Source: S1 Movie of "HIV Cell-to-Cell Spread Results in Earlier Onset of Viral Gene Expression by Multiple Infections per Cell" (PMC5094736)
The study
The authors use time-lapse microscopy and automated image analysis to time the onset of HIV gene expression in a human T cell reporter line, comparing target cells cocultured with infected donor cells with target cells given cell-free virus.

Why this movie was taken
It is the basic recording of infection in RevCEM-derived clones. Target cells (clone G2) express mCherry (red) and carry a GFP reporter that responds to the HIV protein Rev; a target cell with GFP as well as mCherry appears yellow. Donor cells (clone E7) are labelled with the vital stain CellTrace Far Red (blue), so that donor-target fusions can be excluded. Virus is NL4-3. Infection was limited to two hours by washing, then adding the protease inhibitor atazanavir before filming. The caption does not say whether this is the coculture or the cell-free condition; coculture is likely. Single panel, 20x objective, one frame every 30 min; the printed clock (hours:minutes post-infection) runs from 16:00 to 48:00. Scale bar 20 µm.

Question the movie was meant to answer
Does the Rev-dependent GFP signal become detectable in target cells after the infection window, and if so, when and in which cells?

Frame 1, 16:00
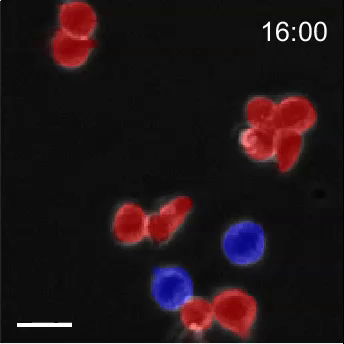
These CD4 T cells are poised to show when an incoming HIV genome becomes active. In known HIV biology, the virus enters, reverse-transcribes its RNA, integrates the DNA and begins transcription. Fully spliced transcripts leave the nucleus first and encode Tat, which boosts transcription, and Rev, which exports intron-containing viral RNAs. The targets' GFP reporter depends on Rev, so its signal marks Rev function plus the time needed to make and mature GFP, and therefore lags true onset. Atazanavir leaves newly released virions immature and non-infectious, so cells that light up should all date from the two-hour infection window. It does not stop Env-driven cell fusion, which is why the donors carry CellTrace: a fused cell would carry both labels.

At 16 h, about ten targets hold mCherry and none shows detectable GFP. Any infected target is therefore still below the reporter's threshold, and infected and uninfected cells cannot yet be told apart. Two CellTrace-labelled donors remain separate cells. One touches a target, but this contact falls long after the infection window and shows neither transfer nor fusion. Several targets cluster, and a few are elongated or tapered, probably from the crawling typical of T cells; most are rounded with smooth outlines and look intact.

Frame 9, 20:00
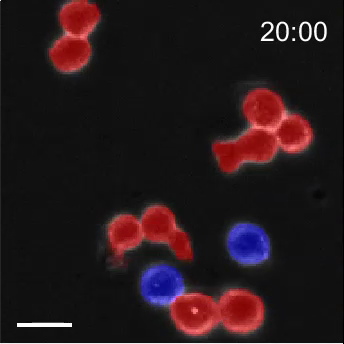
Through 20 h, no target has made enough Rev-driven GFP to detect: every one still shows mCherry alone. Viral DNA could already be integrated and early transcripts building up in some of them, but that stage is invisible to this reporter, so the silence cannot separate slow infection from no infection.

The targets are nonetheless active. Cells in the clusters push out protrusions, taper, climb partly over one another and round up again, often within 30 min. This reversibility strengthens the earlier guess of crawling and argues against injury. Probably actin-driven protrusion moves them while cell-cell adhesion keeps the groups together.

The donor beside the lower target pair stays in contact with its neighbour for the whole interval, yet CellTrace and mCherry remain in separate cells, so there is no sign of fusion. That neighbour covers a larger area by 17:30 and stays that way, too fast for growth alone; it probably spread or settled into the focal plane.

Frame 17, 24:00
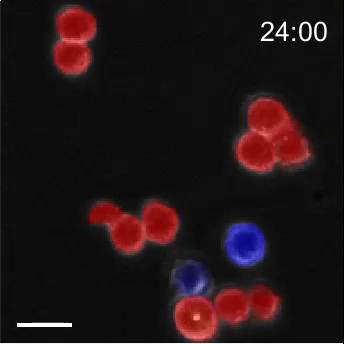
Twenty-four hours after infection, one target may be just crossing the Rev reporter's detection threshold. The large target beside the donor carries a faint GFP signal at 24:00, slight but above the flat baseline of every other target. One faint frame could mislead, and the donor covering this cell at 22:30–23:30 hides any earlier rise, so the next frames must confirm it. All other targets show mCherry alone.

At least one target is probably still cycling. The outer cell of the lower pair, large through 23:30, is replaced by 24:00 by two smaller touching cells of similar combined area, which fits cytokinesis. A deep constriction during crawling could look alike, so lasting separation is the test. Division would also share any viral genome products and mCherry between daughters.

The neighbouring donor moves around or over the other target. Their signals overlap strongly near 22:30, but by 24:00 the two are distinct again, so this was stacking, not fusion. The donor now looks dimmer and haloed, probably because it lies out of focus, though declining health is possible.

Lobes elsewhere retract into cell bodies within 30 min, so the earlier count of ten probably included protrusions; nine targets is likelier before this division.

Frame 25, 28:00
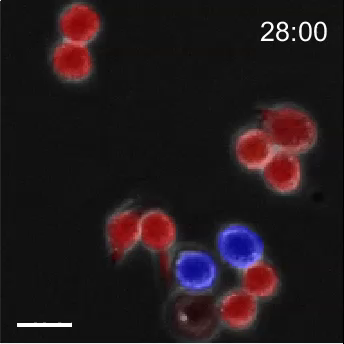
The first target has switched on the Rev reporter, but it fails within hours. The large target touching the donor, faintly GFP-positive at 24:00, gains more in each frame to 26:00, roughly threefold, while keeping full mCherry. Rev is therefore probably already exporting intron-containing RNA: a steady two-hour rise in an intact cell is hard to explain by autofluorescence of a dying one. It shows no CellTrace, which argues against fusion with the donor.

By 26:30 this cell has dimmed abruptly, and by 28:00 only a faint ghost remains. Losing both cytosolic proteins so quickly fits a permeabilized membrane and death; defocus is less likely because the loss deepens. Viral toxicity is plausible, but one cell cannot prove it.

The two small lower targets stay separate, supporting division. The donor's brightness recovers, dips and recovers, so its earlier dimming was focus, not decline. A long target process crosses it without lasting label mixing. In the upper trio, one target looks large and dim (spreading, defocus or early damage), and its neighbour shows faint GFP by 27:30–28:00, absent from the trio's other cells.

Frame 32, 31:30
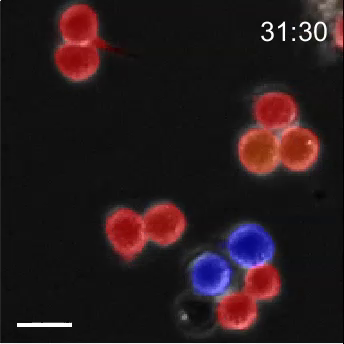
Two targets in the upper trio now express the Rev reporter, one after the other, and a third elsewhere may be starting. The neighbour first faint at about 28:00 gains GFP steadily through 31:30; the second emerges at 29:30–30:00, is clearly positive by 30:30–31:00 and is still rising. Sustained accumulation in intact, motile cells supports Rev function. Neither shows CellTrace, arguing against donor fusion. Their stagger could reflect differences in entry, reverse transcription, integration or Tat feedback; Rev's need to multimerize on viral RNA may sharpen each onset.

The rounder cell of the left-hand pair also edges above baseline, faintly, by 31:30. It touches no donor.

The trio's third member regains full mCherry by 30:00, so its dimness was probably focus, not damage. The lower target's death is now firm: a visible outline has held no fluorescence since 28:30.

A strongly double-positive cell or clump enters at the edge at 31:00, but only granular, nearly non-fluorescent material is there at 31:30, beside an mCherry-positive cell. It may be a lysed infected target or have left the field. The other left-hand target pinches into an hourglass, then rounds up undivided. The remaining targets stay GFP-negative.

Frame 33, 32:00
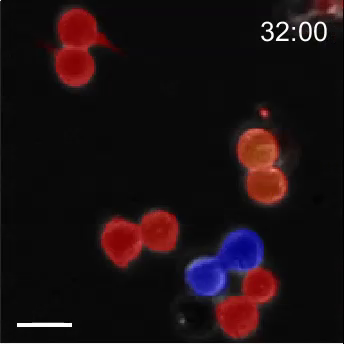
Rev-driven GFP persists in the two upper targets, which stay rounded with smooth outlines. The first to switch on still leads, so both are probably continuing to make reporter, although a single 30-min step is too short to measure a rise. They have rearranged from side by side to end to end, with no CellTrace in either. The round target of the left-hand pair strengthens its faint GFP signal, so it is probably a third productively infected cell, still far dimmer than the upper two.

The upper pair's GFP-negative companion has vanished from view as an intact cell. A small, bright mCherry fragment lies near its former position and a faint haze beside the pair. Lysis could explain this, but the same cell dimmed and fully recovered between 27:30 and 30:00, so it may instead have left the focal plane or slipped over or under its neighbours. Without GFP, its death, if real, could not be attributed to productive infection.

In the upper-left pair, mCherry-filled processes now extend from both sides of the junction, either protrusions or a thin target squeezed beneath. The two donors now touch but remain separate, and the other visible targets remain GFP-negative.

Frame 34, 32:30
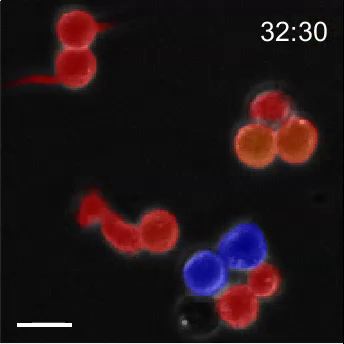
The third target in the upper group is probably alive. An intact mCherry-positive cell without visible GFP now sits against the two Rev-reporting targets, where only a small bright fragment was seen 30 min ago. It more likely left the focal plane or lay over or under its neighbours than died, since a lysed cell could not regain its cytosolic mCherry. Another target crawling in is possible but less likely.

The two infected targets have moved from end to end to side by side and keep their GFP, with the slower one perhaps catching up. Rev activity has not visibly stopped their movement. The weaker reporter cell of the left-hand pair edges up again, so its Rev-dependent expression is accumulating slowly.

The GFP-negative targets remain motile too. The partner of that weak reporter cell has stretched into a bent, narrow-waisted body, probably crawling, and a process about 20 µm long now leaves the lower cell of the upper-left pair. Whether it belongs to that cell or to a hidden target is still unresolved. The donors stay unfused.

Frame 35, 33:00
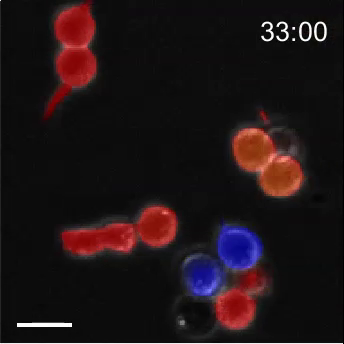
Rev-dependent expression evens out between the two upper infected targets: the one that switched on second now matches its neighbour's GFP. They have shifted their contact again. The weaker reporter cell in the left-hand pair holds its faint GFP.

The third member of the upper group is out of view again. A nearly non-fluorescent rounded outline sits against the two reporter cells, with only a thin mCherry sliver nearby. The outline fits a permeabilized cell or a cell far out of focus. Having already disappeared and returned once, this motile target may again be hidden or out of focus, perhaps beside separate remains; fresh lysis is possible but one frame cannot show it. No GFP was visible, so productive infection cannot be blamed.

Among GFP-negative targets, the bent left-hand cell has straightened into a band with a shallow waist; an earlier pinch reversed, so crawling remains likelier than division. The upper-left process has shortened and swung around, as an active protrusion would. One small lower target looks dimmer and irregular, possibly from defocus. The donor beside the corpse also dims and gains a halo, as if rising out of focus; the donors show no fusion.

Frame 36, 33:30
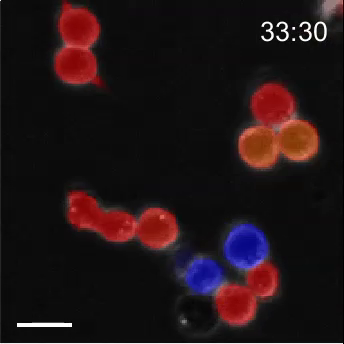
Rev-dependent GFP is still rising in both upper targets, modestly but in both since 33:00, as they roll around each other. The later starter has now drawn level with or slightly passed the first. The weaker reporter cell in the left-hand pair stays faintly positive, and no further target has turned on.

The third target in the upper group is again an intact mCherry-positive, GFP-negative cell touching them. Pale material persists between the three cells, so the non-fluorescent outline was probably separate debris that this motile cell repeatedly covers or passes. Replacement by another target remains possible.

In the upper-left pair, both processes switch sides together and stay roughly aligned across the pair, favouring a thin target squeezed beneath over separate protrusions. The bent left-hand target now has two rounder lobes joined by a waist; lasting separation would indicate division.

The dim lower target regains mCherry and a smooth outline, arguing against damage. The donor beside the corpse has become smaller, and a faint CellTrace-labelled body has appeared against it. This may be a bleb, or an out-of-focus daughter of a dividing donor, since the cell rounded and lifted 30 min earlier. No donor has fused.

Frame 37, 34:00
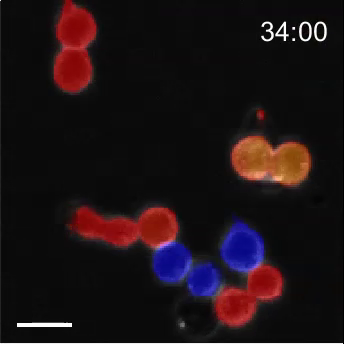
Rev-dependent expression continues to rise in both upper targets, faster in the right-hand cell, the later of the two to switch on. It now leads its neighbour. They remain rounded and in contact, without CellTrace; bright texture in the left cell probably comes from overlapping material. The weaker reporter cell of the left-hand pair also gains GFP. It had begun to do so before any donor touched it, so this is not label or GFP passed on by the donor now at its side.

A donor has probably divided. The one beside the corpse was about 17 µm across at 32:30, lifted and haloed at 33:00, and is now two touching CellTrace-labelled cells of about 15 and 13–14 µm; no donor entered at the edge of the field. A hidden donor coming into focus is the alternative. CellTrace and mCherry remain in separate cells. Another donor extends a short process.

The third upper target is missing again, leaving a faint outline with a small mCherry fragment. A motile or loosely attached target probably comes and goes beside separate debris, though where it goes is unseen.

In the upper-left pair, only the upper process remains, weakening the case for a single target squeezed beneath. The left-hand lobes are still joined, so division is unsupported.

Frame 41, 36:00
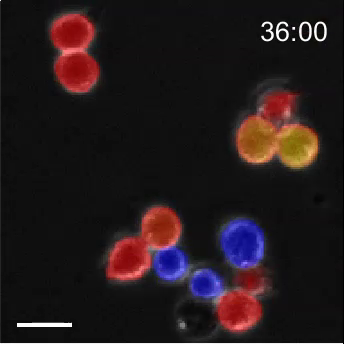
Rev-dependent expression is rising in three living targets at different speeds. In the upper pair, the right-hand cell was already ahead at 34:00 and pulls further away at each step; the left rises slowly. Their positions indicate that the later starter has overtaken the first, so an early onset does not guarantee a high level. Even in contact, each cell sets its own pace, perhaps through differences in Tat feedback, provirus number or integration site. The third reporter cell, in the left-hand pair, has nearly doubled its GFP since 34:00 and is now plain to see. It stays smooth and carries no CellTrace, so its signal probably marks its own provirus rather than fusion with the donor it touches.

Their GFP-negative companion reappears at 34:30 and, dimmer, at 36:00, which still fits a mobile cell passing debris. The hourglass target stretches greatly by 35:30, then gathers into one compact body, so it was crawling, not dividing. The upper-left process retracts, favouring a protrusion over a hidden cell. One small lower target has stayed dim and ragged since 35:00; defocus or early damage remains open. The two small donors stay separate and about the same reduced size, supporting division.

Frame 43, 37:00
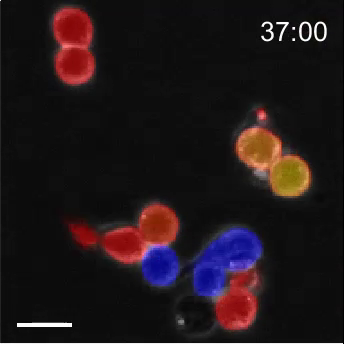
Rev-dependent expression persists in all three reporter cells. GFP jumps at 36:30 in all three together and falls back by 37:00. Mature GFP is too stable to vanish that fast, and cells in separate groups would not flicker in step, so this is an imaging fluctuation rather than biology. Ignoring it, the stronger upper cell and the third reporter cell are slightly brighter than at 36:00 and the other upper cell is unchanged. No other target turns on.

The crawling target beside the third reporter cell compacts, then stretches to about 30 µm with a thin neck and spindle-shaped end. Its earlier recoveries favour migration over division.

The large donor extends a broad process over or beside the neighbouring small donor. Both carry CellTrace, so the label cannot exclude donor-donor fusion, though the small donor keeps its rounded contour.

The upper pair's companion is again reduced to a small mCherry fragment. Pale material now lies on the pair's opposite side too, so the debris may be loosely attached and moving with them. The ragged lower target brightens, then dims, favouring defocus over steady decline.

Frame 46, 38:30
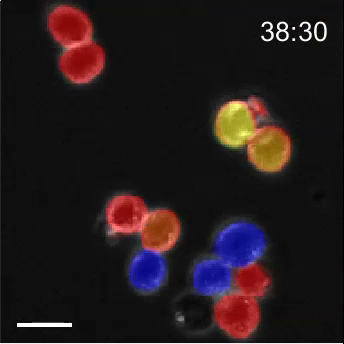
Rev-dependent expression climbs in all three reporter cells. Between 37:00 and 38:30 the upper neighbour gains roughly 40% and keeps it, and the third cell gains about 60%, the largest proportional rise that can be read. Part of the step at 37:30 is shared by all three and may be an imaging change, but unlike the 36:30 flicker it does not reverse. The stronger upper cell swings around its neighbour and reaches the top of the displayed GFP range by 38:00, so any further increase in it can no longer be seen. Ongoing Rev supply and intron-containing RNA export would explain the sustained gains. No other target turns on.

At 38:00 a dim, rounded mCherry body lies opposite the bright fragment, so companion and fragment are separate objects, supporting a cell that comes and goes beside debris. It is unseen again by 38:30.

The large donor has withdrawn its process and both donors keep separate contours, arguing against donor-donor fusion. The left-hand target compacts, stretches and compacts again, confirming reversible shape change rather than division. The ragged lower target regains strong mCherry, which lysis would not allow.

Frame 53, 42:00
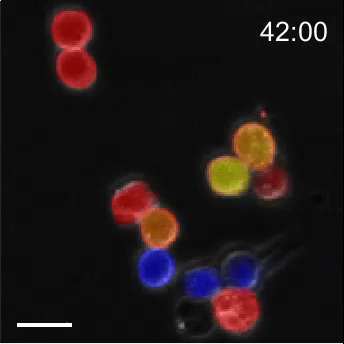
Rev-dependent expression keeps building in the third reporter cell: touching the left-hand donor but free of CellTrace, its GFP rises by about half from 38:30 to 42:00, so its provirus is probably still active. The stronger upper cell stays at the top of the displayed GFP range throughout, and its neighbour holds roughly level. Both stay round and motile, swinging around each other by 42:00. No other target turns on.

The large donor shows a very faint GFP signal from about 38:30 to 41:30, absent from the other donors; overlap with nearby cells could contribute.

The small, ragged lower target dims at 39:30, is overlapped by the large donor at 40:00, and is gone as a distinct cell by 41:00, with pale material left between the donors. Lysis or concealment could explain this, so early damage is open again despite its recovery at 38:30. Fusion is unsupported, since the donor gains no lasting mCherry. The surviving lower target becomes mottled, perhaps from stress or overlap.

The large donor stretches, then rounds, and by 42:00 is small and dim, trailing thin fibres about 20 µm long. These could be membrane protrusions or retraction fibres; the dimness could be defocus or declining health.

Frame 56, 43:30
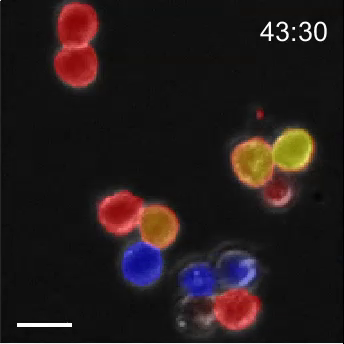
Rev-dependent expression continues to build in two of the three reporter cells. The third cell, beside the left-hand donor, gains nearly a fifth more GFP since 42:00, and the stronger upper cell's neighbour rises modestly too, though uneven brightness from overlap weakens that reading. The stronger cell stays at the top of the displayed GFP range while swinging around to the other side of its neighbour, so its high level is sustained but further gain cannot be read. No other target turns on.

The pair's companion nearly disappears at 42:30 and 43:00, then returns at 43:30 as a small, dim mCherry body with a bright rim. It may be passing beneath them, but its reduced size also fits a shrinking, unhealthy cell.

The fibre-bearing donor fades further, then regains CellTrace as its fibres shorten, favouring defocus over lysis and retractable membrane extensions. The mottled lower target becomes smoother, arguing against progressive damage. The outline beside it stays almost empty of mCherry, fitting a corpse, though whether it is the recently lost target or the earlier death is unclear.

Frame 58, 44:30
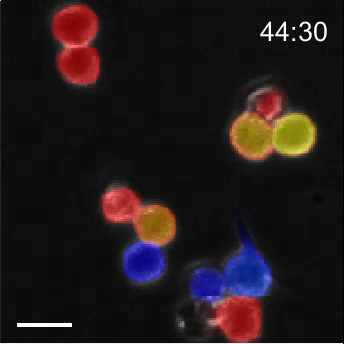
Rev-dependent expression holds at its maximum displayed level in the stronger upper cell and keeps growing in the third reporter cell. The stronger cell's neighbour shows more even GFP as it rounds up, without a clear gain. No other target turns on.

The fibre-bearing donor now carries GFP as well. As it regains full CellTrace at 44:00–44:30, it shows GFP that the other fully labelled donors lack, so dye spillover or focus cannot explain it. It has gained no mCherry, which argues against fusion with a target. Donors come from a RevCEM clone, so this donor is probably reporting Rev in itself. It also sends out a tapered, label-filled process about 17 µm long, a sign of a living cell with active actin that weakens the suspicion of decline.

The pair's companion disappears from one side by 44:00, while mCherry-positive material enlarges on the opposite side and becomes a small, rimmed body by 44:30. The companion probably passed beneath the pair, although the earlier fragment coming into focus could look similar. Its small size still leaves its health uncertain.

The GFP-negative target beside the third reporter contracts, becoming mottled with a pale cap by 44:30. Rounding, defocus or early stress could explain this; retained mCherry argues against lysis.

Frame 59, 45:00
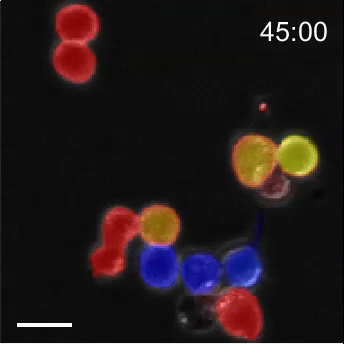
Rev-dependent expression continues, with the third reporter cell still creeping upward and now close to the weaker upper cell's level. The stronger upper reporter stays at its displayed maximum; its neighbour stretches and gains a few bright patches that may be overlap with its companion. No other target turns on.

The upper pair shifts about 8–12 µm, leaving a small mCherry-bright fragment behind, so that piece is not firmly attached to them. The companion, or what remains of it, now lies on their opposite side as a dim, rimmed body. Seeing both at once again shows that they are separate objects. The companion's low mCherry could mean that it is partly underneath or out of focus, or that it is leaking; its earlier recoveries from similar dimness favour focus.

The GFP-negative target beside the third reporter extends from a compact body to about 26 µm, with even mCherry and no pale cap. The stress I suspected at 44:30 is therefore unlikely; it was probably contracting between crawling strokes. The fibre-bearing donor, still GFP-positive, rounds up while its process thins to a strand, probably retracting. The three donors now touch in a row but keep separate contours.

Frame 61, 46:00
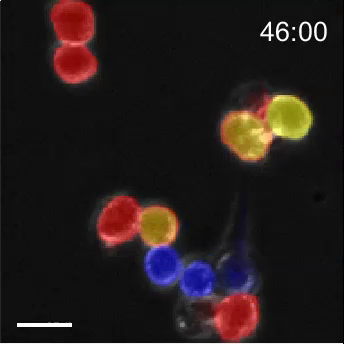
Rev-dependent expression persists in three targets, and a fourth may be starting. The outer cell of the isolated upper-left pair shows a trace of GFP at 46:00, barely above baseline, while its partner does not; the next frames must confirm it. The elongated target beside the third reporter cell is at a similar trace level, too weak to call. The third reporter cell has grown to nearly the level of the weaker upper cell. That upper cell may have gained a little, though angular bright patches suggest overlap. High viral gene expression has not immobilized the stronger cell: it shifts one way, then travels nearly 20 µm the other way between 45:30 and 46:00, though passive drift of the cluster could contribute.

The pair now abuts irregular mCherry-positive material near the former fragment, beside a dark outline. The dim companion is gone from the opposite side; it may have been carried around or hidden, and its survival remains doubtful.

The fibre-bearing donor's process was not simply retracting, as I suggested at 45:00: it thickens by 45:30, then becomes faint strands about 25 µm long as its body dims. Earlier recovery favours defocus, but membrane leakage is possible. A CellTrace-labelled process beside the third reporter cell appears briefly without lasting label transfer. The adjacent target compacts again, as a crawling cell would.

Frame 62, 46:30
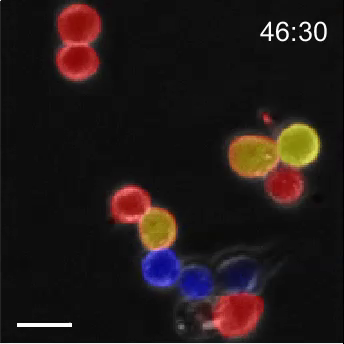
A fourth surviving target is probably switching on the Rev reporter. The outer cell of the upper-left pair, at a trace level at 46:00, has more GFP at 46:30, while the partner touching it stays at baseline. It has met no donor in view and carries no CellTrace, so a slow infection from the two-hour window is the simplest explanation. The three established reporter cells keep their GFP, and the third has caught up with the weaker upper cell despite starting later.

The upper pair's companion is probably alive. A round, mCherry-filled cell about 14 µm across, without visible GFP, now touches both reporter cells on the side away from the fragment. A permeabilized cell could not refill with mCherry in 30 min, so it was more likely hidden beneath the pair or out of focus, although another target crawling in is possible. The neighbour's angular bright patches largely disappear as this cell emerges, which supports overlap rather than a wrinkled surface or a real GFP rise. The upper pair shifts together by about 8–11 µm, leaving the small fragment behind again.

The fibre-bearing donor stays dim but keeps some CellTrace, while its fibres swing to a new side. They could be moving actively or drifting, so its health is still uncertain. The target beside the third reporter cell rounds up further with its mCherry intact.

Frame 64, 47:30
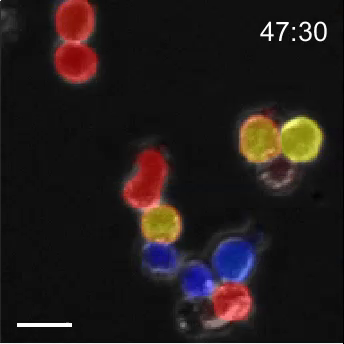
Rev-dependent expression is now building in a fourth surviving target. GFP in the outer cell of the upper-left pair more than doubles between 46:30 and 47:30, while its partner stays negative. Another donor touches it at 47:00 and is gone by 47:30, leaving no CellTrace; GFP had appeared before this contact, which is in any case too late for the infection window. The third reporter cell, beside the left-hand donor, has now passed the weaker upper cell, and the stronger upper cell stays at its displayed maximum.

The fibre-bearing donor dims further at 47:00, then regains full CellTrace by 47:30 while keeping its fibres. This label binds covalently to cell proteins and could not refill a leaky cell, so the dimness was defocus and the leakage suspected at 46:00 is unlikely. Its GFP is visible again whenever it is in focus, consistent with a reporter in the donor itself.

The upper pair's companion becomes a faint, rimmed body, much as that donor looked when dim. It has probably left the focal plane again, though lysis since 46:30 remains possible.

The target beside the third reporter cell restretches to about 22 µm, still crawling with intact mCherry and no more than a trace of GFP.

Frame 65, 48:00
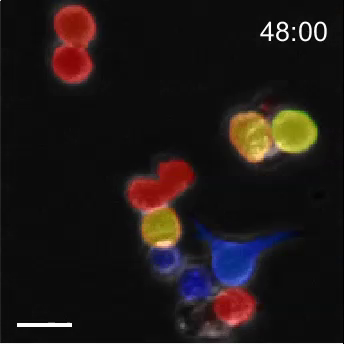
The recording ends with Rev-dependent expression in four living targets: two in the upper group and the left-hand cell, first detected in sequence between about 28 and 32 h, and the outer cell of the upper-left pair, which emerged near 46 h and is still rising. None carries CellTrace, so they most likely express proviruses from the two-hour window; an onset 18 h after the first of these shows how widely infected cells can differ in timing. The third reporter cell, last of the early three, is now brighter than the first. The target beside it has a faint GFP signal, weak but its highest so far, so a fifth onset is possible but unproven. The other mCherry-positive targets show none, which cannot distinguish uninfected cells from silent or slow infections.

The fibre-bearing donor now sends out two tapered processes about 12 and 19 µm long. CellTrace fills both, whereas the fibres at 47:30 were nearly empty of label, so cytoplasm probably extends into them, though better focus may contribute. Its body holds both CellTrace and its strongest GFP yet, supporting a living donor with its own Rev activity.

The upper pair's companion disappears again as angular bright patches return in the neighbouring reporter cell. This repeats the 46:00 pattern and favours overlap over a GFP rise. The target beside the third reporter bends sharply into two broadly joined lobes, still crawling rather than dividing.

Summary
In these CD4 T cells, an incoming HIV genome is reverse-transcribed, integrated and transcribed. Tat amplifies transcription, and Rev exports intron-containing RNA. The GFP reporter needs Rev, so it marks late-arriving evidence of viral activity. Atazanavir blocks new infectious virions, so expression should date from the two-hour window.

At 16:00 targets held mCherry without visible GFP. One turned faintly GFP-positive at 24:00, rose to 26:00 while intact, then lost both proteins by 28:00, probably by lysis. In the upper group, one target became detectable at about 28:00 and its neighbour at 29:30–30:00. A third, in the left-hand pair, followed at about 31:30, before any donor touched it. All three stayed intact and accumulated GFP, the stronger upper cell reaching the top of the displayed range by 38:00. A fourth survivor, in the upper-left pair, emerged at 46:00–46:30 and was rising at 48:00.

Other targets kept crawling; one target probably divided near 24:00 and one donor at 33:00–34:00. Another small target disappeared by 41:00. Some cells repeatedly dimmed and recovered, so focus or overlap complicated judging their health.

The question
Yes: Rev-dependent GFP becomes detectable after the infection window, cell by cell, at about 24, 28, 30, 31.5 and 46 h, supported by 16:00 (none), 26:00 (one), 32:00 (three), and 48:00 (four living). The first positive target died. A trace in one more target at 48:00 is unproven. None carries CellTrace, arguing against donor-target fusion.

The movie answers the question clearly for detection and identity, and gives onset times to about half an hour to an hour above the display's baseline, though GFP lags Rev activity, mCherry and the brightest GFP are saturated in the display, and few cells are seen. It cannot identify the infection route, compare coculture with cell-free virus, or distinguish uninfected from silently infected targets.

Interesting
1. The earliest expresser loses its contents about two and a half hours after GFP appears, while the next three survive for 16–20 h. Early expression might reflect a higher viral dose and greater toxicity. GFP rose steadily before the collapse, so autofluorescence of a dying cell is unlikely, but this is one cell. Test by tracking many cells with a death dye, varying virus dose, and comparing uninfected and reverse-transcriptase-inhibited controls.

2. Onset order does not predict level. In the upper pair the later starter overtakes the first at about 33:30–34:00, and the left-hand cell, later still, passes the first by 47:30. Provirus number, Tat feedback or integration site could differ; a single-cell study in primary CD4 T cells found expression largely robust to integration site (PMC13436327), which makes the first two more attractive. The overtaking is fairly certain if positions track identity; its cause is not. Test with raw-intensity tracking, then single-cell proviral counts and viral RNA measurements.

3. One CellTrace-labelled donor gains GFP, faintly from about 38:30 and clearly from 44:00 to 48:00 when in focus, without gaining mCherry; the other donors do not. It is probably reporting Rev through a reporter inherited from RevCEM, so GFP alone does not identify a target. Confidence is good for the signal, moderate for the explanation. Test with separate GFP and CellTrace channels, spectral controls and Gag staining; actin inhibition would test its processes separately.

